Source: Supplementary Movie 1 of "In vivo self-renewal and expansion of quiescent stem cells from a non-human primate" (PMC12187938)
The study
The authors look for stem cell populations in limb muscle of aged gray mouse lemurs (Microcebus murinus), taken postmortem. They sort cells by surface proteins and test what the sorted cells do in culture and after transplantation into mice.

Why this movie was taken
It is part of the culture test of candidate muscle stem cells. Cells sorted as NCAM1-positive and THY1-negative were seeded (20,000 cells), expanded, and put through myogenic differentiation; the methods describe collagen-coated dishes and a low-serum medium for this step. The supplement calls the filmed cells myotubes. It is a single panel of live cells in transmitted light, with no fluorescent marker named; the paper gives no meaning to the brown and blue-grey tints. No drug treatment is stated. Frame interval, real duration, days in differentiation medium, magnification and scale are not given, and no clock or scale bar is visible. Many frames are repeats, and the whole picture is slightly shifted between the first and last frames.

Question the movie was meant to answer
How do the cells behave over the recording, and does anything in the field change shape or position, where and in what pattern?

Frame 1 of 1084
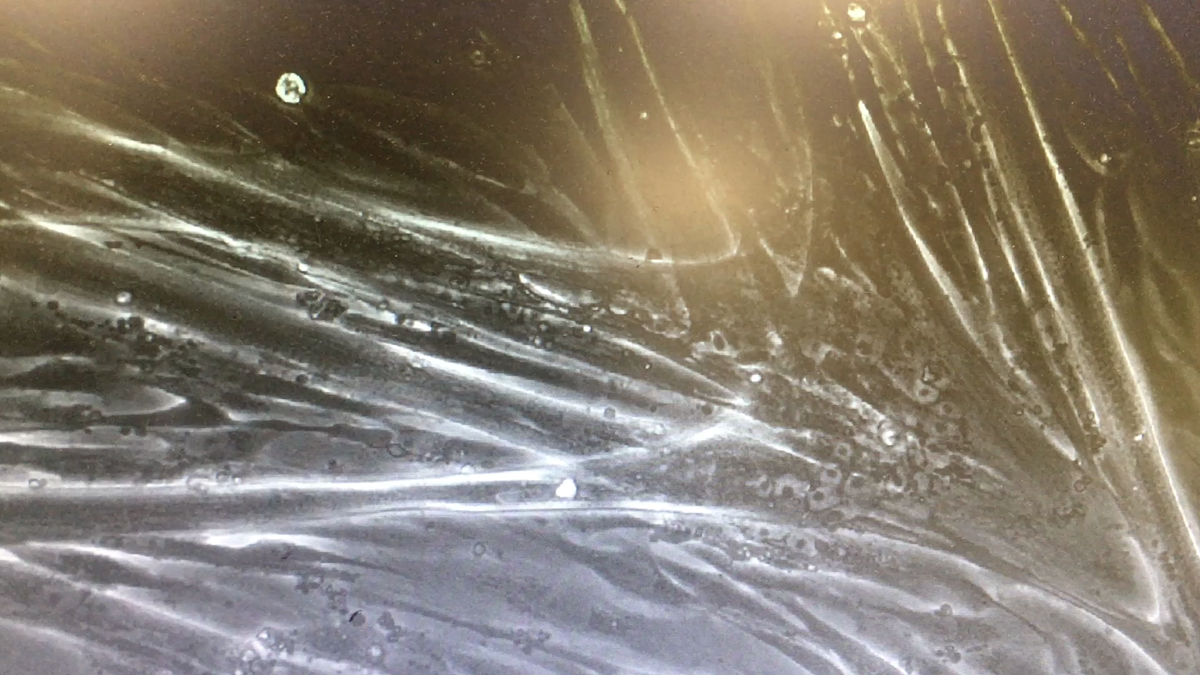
These cells descend from NCAM1-positive, THY1-negative cells of aged lemur muscle, and the culture tests whether that population can build skeletal muscle. In other mammals, myoblasts in low serum leave the cell cycle, align and fuse into multinucleated myotubes, which then assemble actin and myosin into sarcomeres. A mature enough myotube can twitch without a nerve: its membrane depolarises, the sarcoplasmic reticulum releases calcium, and the filaments slide. Contraction would therefore be a functional test of differentiation, beyond shape alone.

Here the culture is already well differentiated in form. Long, thick cells run side by side in bundles, their edges bright from phase-type contrast, and two differently oriented bundles converge on a broad granular region. Some tubes taper, and others meet or cross at a junction that may be branching, fusion or simple overlap. The many ring-like bodies in the granular region could be clustered nuclei, as in a wide syncytium, or vacuoles and debris; I can't separate these. Flatter cells lie beside the bundles, and a few rounded, refractile bodies are probably dying or detached cells.

Striations aren't resolved, and one frame can't show contraction. A twitch should shorten particular tubes along their axis and tug on attached neighbours, whereas stage drift would move everything equally.

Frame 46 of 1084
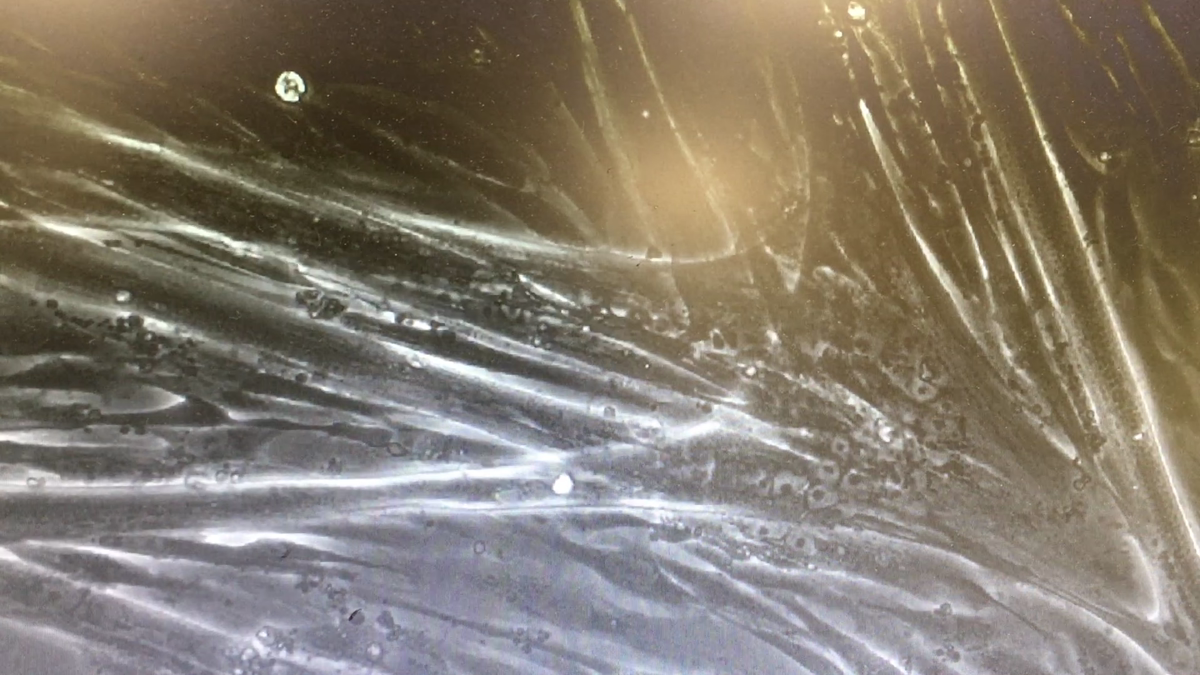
One connected group of myotubes has probably twitched and is already relaxing. The culture is still through frame 33, then from frame 35 to 41 the tubes meeting at the central junction shift abruptly. The junction and the refractile body beside it are drawn up and back along the left-hand bundle, by a little over a third of that body's width, and the arm running toward the granular region bends. The upper tubes of the left-hand bundle move sideways toward the bundle's middle at the same time, and the granular region is drawn toward the bundle. By frame 46 roughly 40% of this has reversed.

The isolated round body, the flat cells below, the far right-hand bundle and even the tubes between the two moving limbs stay still, which rules out stage drift. Both limbs bow outward at rest and straighten while their granular end comes closer, so both are probably shortening; a passive limb would go slack. Sudden displacement after rest fits calcium-triggered actomyosin shortening better than crawling or fusion, which would progress gradually. One movement can't establish rhythm, and calcium and voltage aren't measured.

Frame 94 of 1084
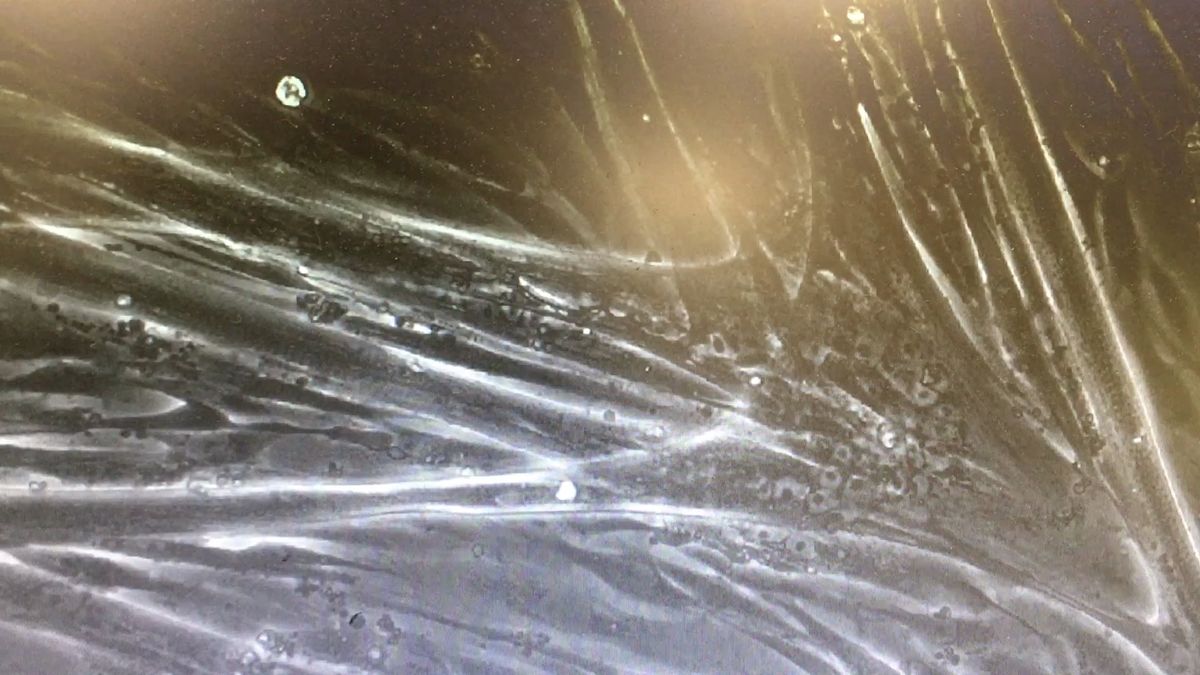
The connected myotubes let go of the first twitch, rest briefly, and pull again just as far. By frame 62 the refractile body at the junction has slid back toward the granular region, the arm has straightened and the upper tubes have returned sideways to their resting line. By frame 65 the whole group is displaced again, matching the peak of the first pull and exceeding its partly relaxed state at frame 46. It holds there to about frame 73, is more than half recovered by frame 75, and is close to rest by about frame 85. The isolated round body doesn't take part. The slight net shift in frame 94 is shared by the whole field, so it is drift.

Relaxation probably reflects calcium being pumped back into the sarcoplasmic reticulum, with stretched attachments and neighbours restoring tube length. That reversal argues against crawling, fusion or lasting contracture. A second pull of equal size suggests the membrane can re-excite without a nerve and that one twitch doesn't exhaust the calcium stores, although the trigger is unseen and two pulls don't establish a rhythm. The far right-hand bundle shows no clear separate movement.

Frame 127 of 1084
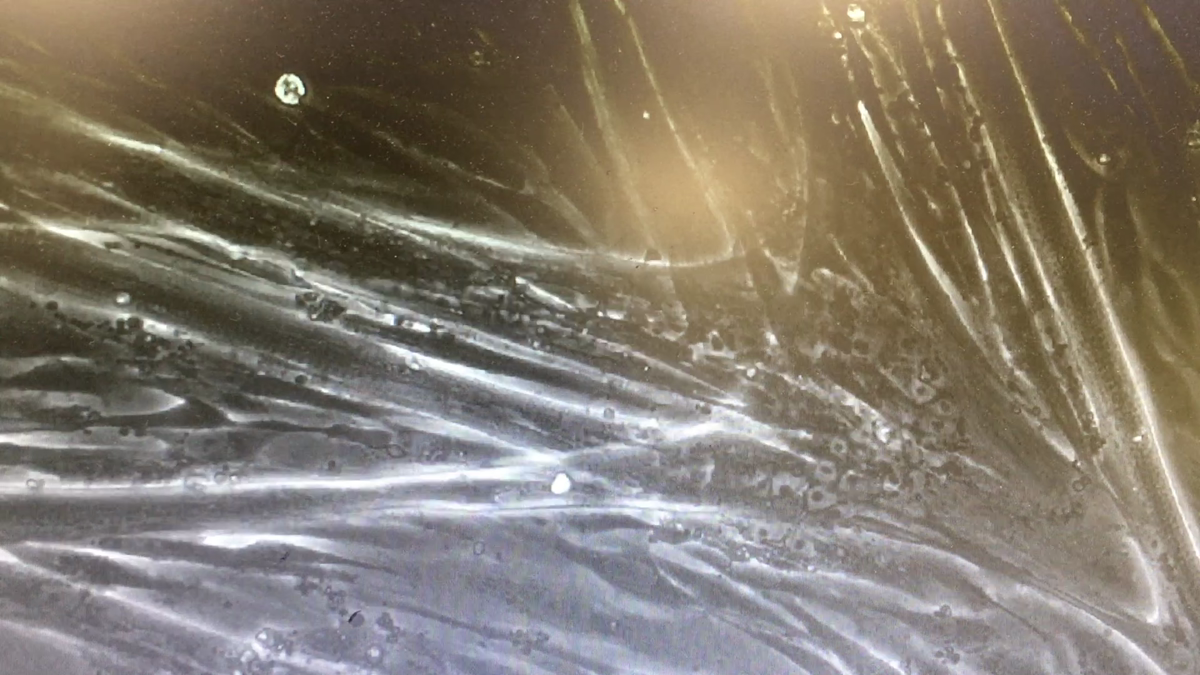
The same connected myotubes most likely twitch for a third time, now after a longer rest. Through frames 99 to 121 the network holds its relaxed shape, then by frame 127 the junction and its refractile body jump up and back along the left-hand bundle and the arm toward the granular region kinks again. The near side of that region, with the pointed cell tip above it, is drawn the same way, so tension probably passes through shared attachments or a continuous syncytium.

The far right-hand bundle and flat cells below stay nearly still, so the pull is local. The quiet spell argues against steady creep, and the repeated direction suggests the same sarcomere-bearing tubes are shortening again, presumably on another calcium release. The pulls are unevenly spaced by frame number, which would suit irregular spontaneous firing, but repeated frames and unknown timing prevent a rate. Relaxation from this pull isn't yet seen.

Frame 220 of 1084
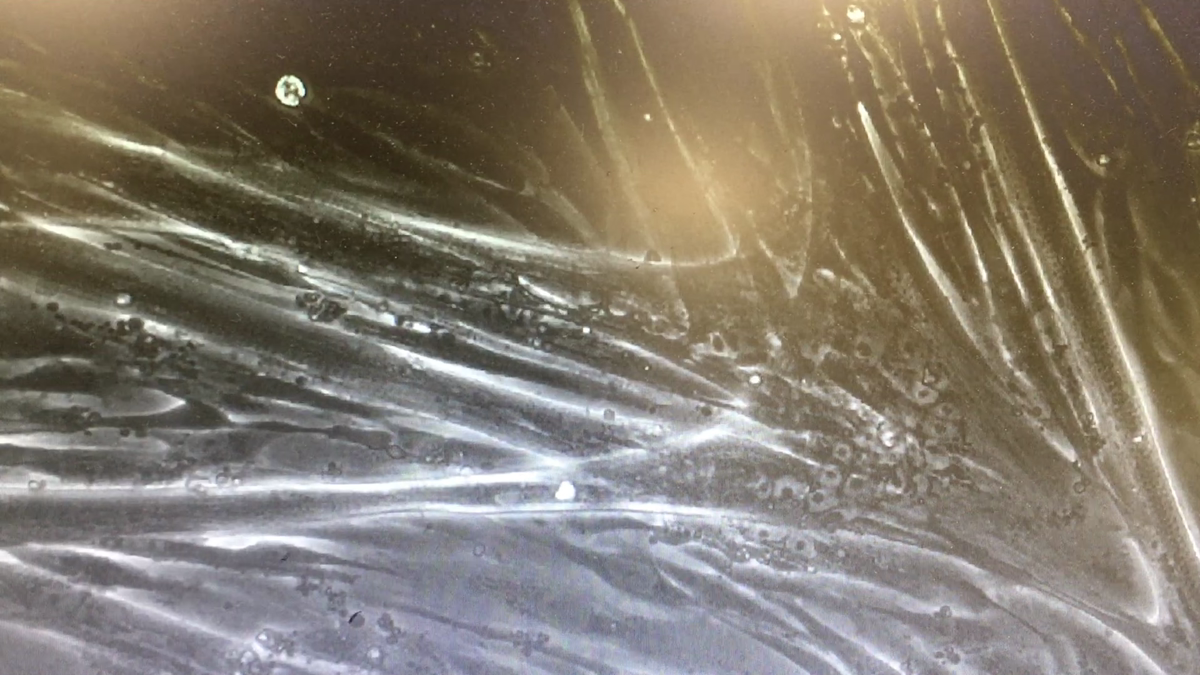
The connected myotubes relax from the third pull, rest, and twitch a fourth time with about the same excursion. The refractile body at the junction is mostly back by frame 143 and the arm straightens, with only a small tail after about frame 149. The group then holds this shape through frame 197. By frame 199 the junction, the upper tubes of the left-hand bundle and the granular region have all been drawn in again, reaching nearly the displacement of the earlier pulls. Relaxation is already under way at frame 205, and by frame 220 the group is almost at rest.

Coming back to almost the same resting shape suggests an elastic network whose attachments survive each pull, with calcium presumably cleared between releases. Four excursions of nearly equal size fit an all-or-none trigger, such as an action potential, better than graded force, though voltage isn't measured. The isolated round body and far right-hand bundle stay nearly still, so activity remains confined to this coupled group. Repetition after rest strengthens the case for spontaneous contraction, although the intervals so far are uneven.

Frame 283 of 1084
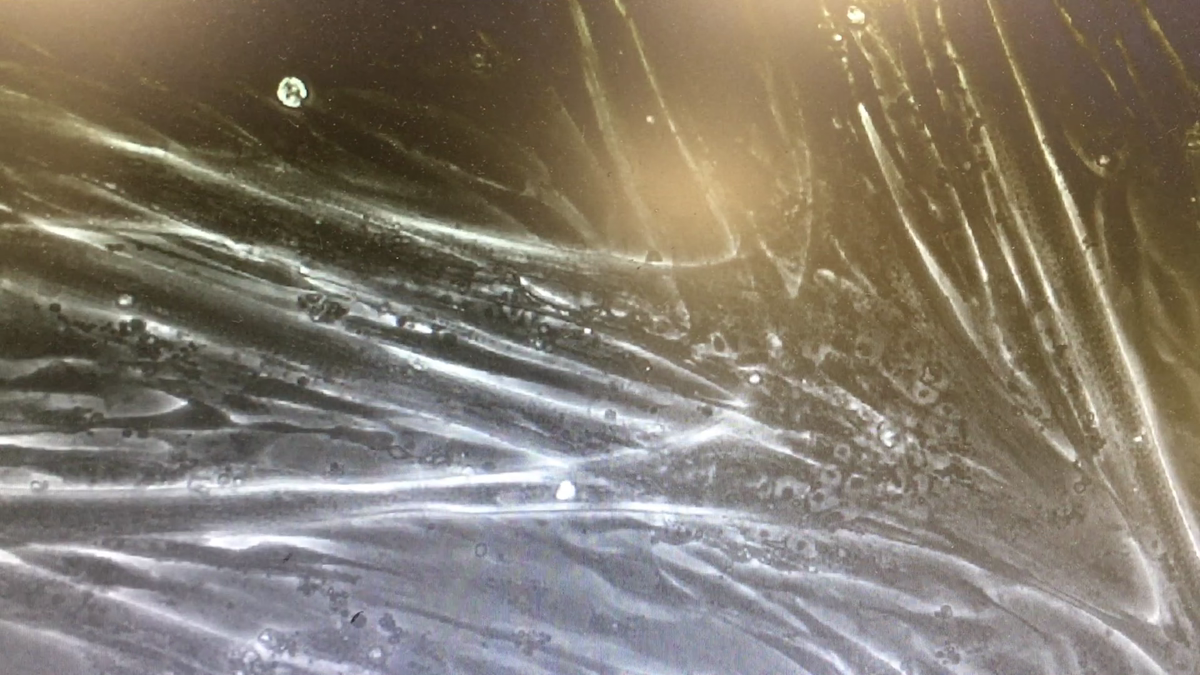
The connected myotubes fire a rapid run of three twitches, each beginning before the last has fully relaxed. The junction, upper tubes and granular region are drawn in by frame 225, let go to about a third of that displacement by frame 237, pull again to a peak at frame 245, let go by frame 257, and pull once more to a peak near frame 269. By frame 283 the refractile body is mostly back and the arm is straight, with a small residue still relaxing.

With the fourth twitch, these make four pulls at intervals of roughly 17 to 26 frames, the closest spacing so far. In rat muscle units, a train of pulses gives an unfused tetanus, a sum of successive twitch-like responses (PMC5021327), and this run resembles that. The peaks are only slightly higher than a lone twitch, so the displacements add little; stiff anchorage could limit them, or each twitch may already be near its full excursion. Each release starts on much the same schedule as after a lone twitch, so a burst of firing is a better explanation than one prolonged calcium release. The final release argues against contracture.

The isolated round body and the far right-hand bundle show no contraction, so the activity still appears local.

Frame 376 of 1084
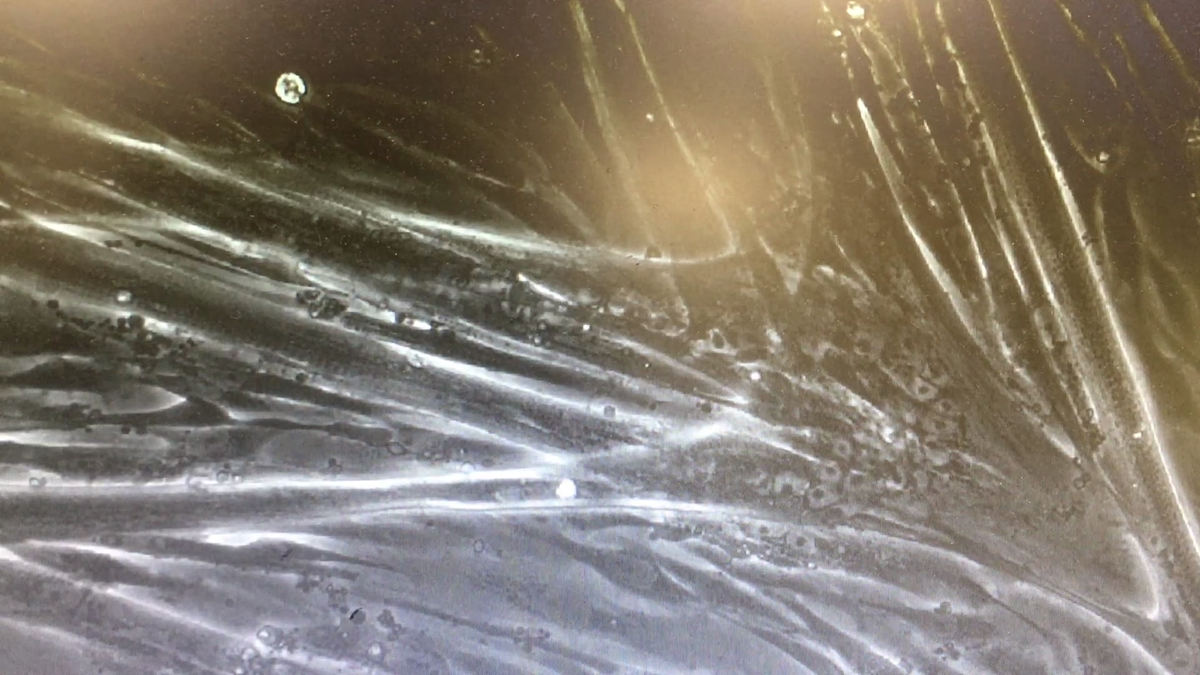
The coupled myotubes finish relaxing and then rest through most of this interval, their longest quiet spell so far by frame number. A residue of about 15% of the last pull fades by about frame 300, and from then through 371 the junction, the arm and the upper tubes keep their places. After a run of close twitches, this return argues against lasting contracture or torn attachments. The tail could be residual calcium being cleared or attachments settling viscoelastically. Calcium has presumably stayed low enough afterwards to keep the filaments from generating much force.

At frame 376 the upper tubes of the left-hand bundle, the arm near the junction, the granular region and the pointed cell tip above it all lose sharpness together, while the isolated round body and far right-hand bundle stay crisp. These are the same parts that moved in the earlier pulls, so a new pull is probably starting and blurring them within one exposure. A general focus change would have softened the still tubes as well. The displacement is still too small to show a peak. The small shift shared across the field is drift.

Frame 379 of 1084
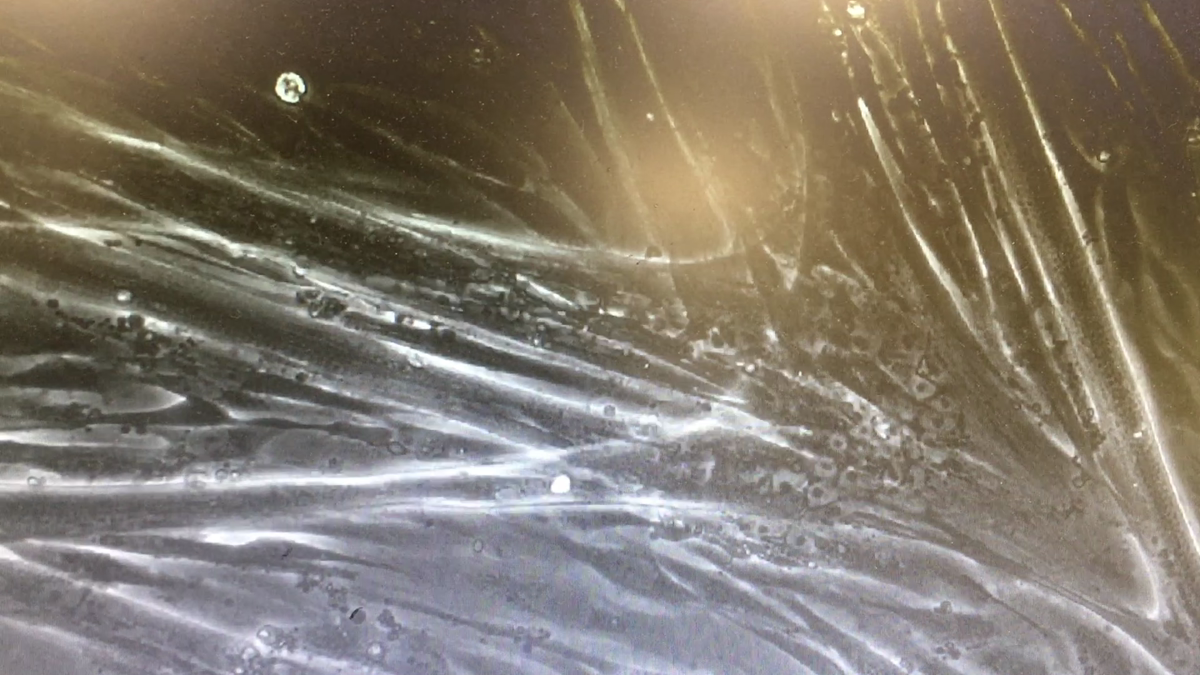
The coupled myotubes are pulling again, and within three frames they have almost reached the full displacement of earlier twitches. The junction and its refractile body are drawn up and back along the left-hand bundle, the upper tubes move sideways toward the bundle's middle, and the granular region with the pointed cell tip above is drawn the same way as before. The isolated round body, flat cells below and far right-hand bundle stay put, so drift can't explain this.

This confirms frame 376 as the onset of a pull. All the moving parts softened together there and are displaced together now, so the movie gives no order in which they fire. That isn't surprising: in rat myotube cultures some recorded potentials were almost perfectly synchronous and others travelled at 150–200 cm/s (PMC5095645), faster than these frames could follow. A round body on the tube just above the junction doesn't move, so the middle tubes of the bundle aren't visibly shortening although they lie between two limbs that are. Either they weren't excited or they are too firmly attached to shorten. Relaxation isn't yet visible.

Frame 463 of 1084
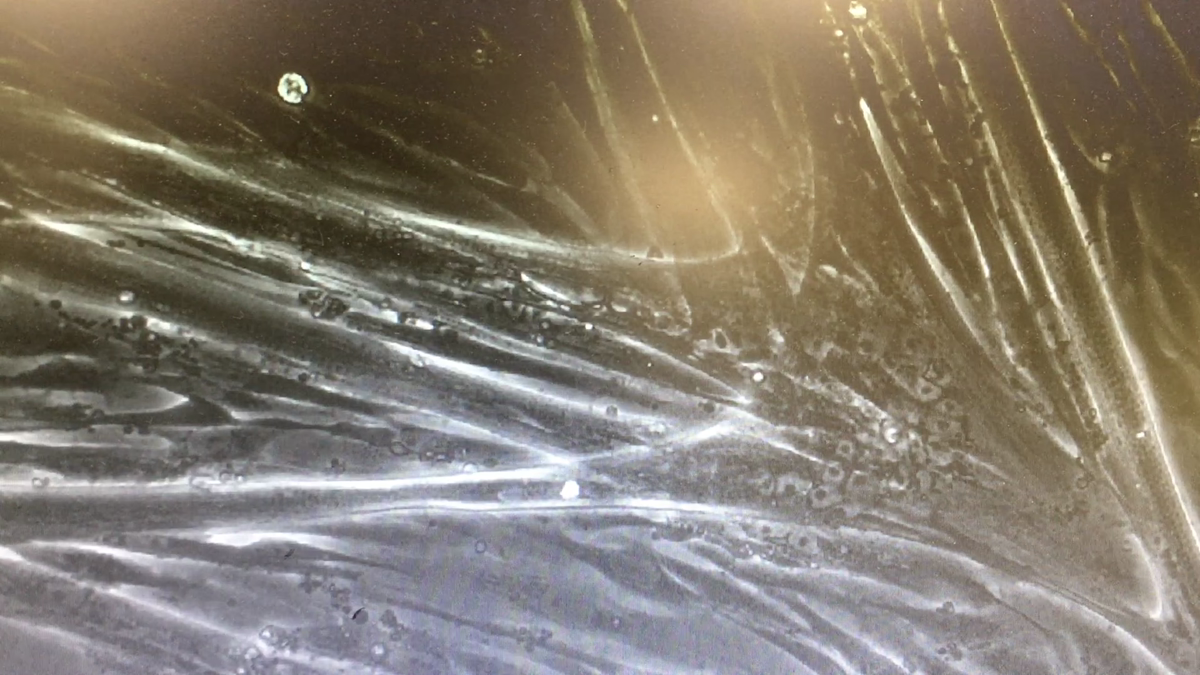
The coupled myotubes let go of this pull almost completely, then twitch again at full size, and rest. By frame 393 the junction and its refractile body have slid most of the way back, and by about frame 401 the arm, upper tubes and granular region are close to rest. At frame 405 the same parts blur and start to move, and by frames 409 to 413 they are drawn in as far as in the previous pull. Most of this has reversed by frame 421, with a small tail to about frame 430, and the group holds its resting shape through frame 463.

These are two separate twitches about 30 frames apart, so a second calcium release after near-complete relaxation explains them better than neighbouring tubes relaxing at different times. The equal excursion suggests that the calcium stores and filaments recover within that gap. The refractile body comes to rest very slightly nearer the granular region than before, while the tubes regain their positions, so it may have slipped a little on its support. The far right-hand bundle again shows no contraction of its own.

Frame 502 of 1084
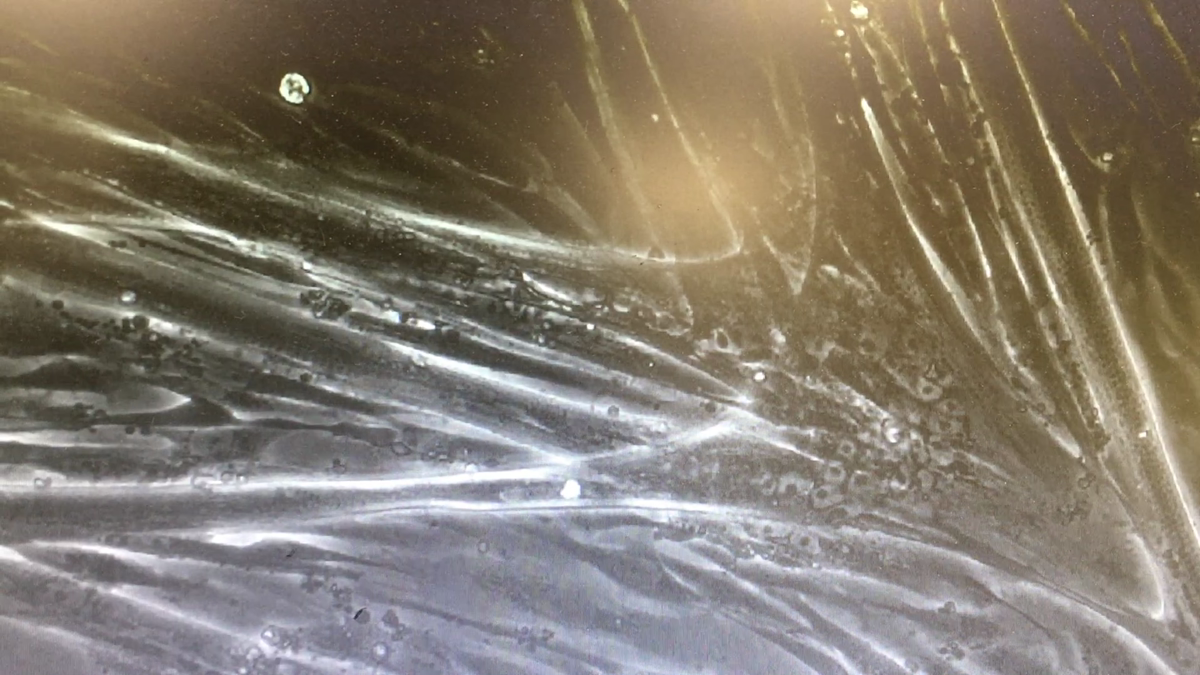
The connected myotubes twitch once more and then rest. By frame 467 the junction and its refractile body are drawn up and back along the left-hand bundle, the upper tubes move sideways, the granular region is pulled in, and the arm bends. The group stays near this displacement to about frame 475, has lost more than half of it by frame 477, and from about frame 483 through 502 is back at its resting shape apart from a small tail.

In size and in duration by frame number this matches the earlier lone twitches and each pull in the close run from frame 225 to 283. One stereotyped response, triggered at irregular times, therefore seems to account for the different patterns, presumably one action potential and one calcium release that is promptly pumped back. Neither is measured.

The round body on the tube just above the junction again stays still while the limbs on either side move, so the middle tubes don't visibly shorten. The flat cells below and the far right-hand bundle show no contraction, so activity remains local.

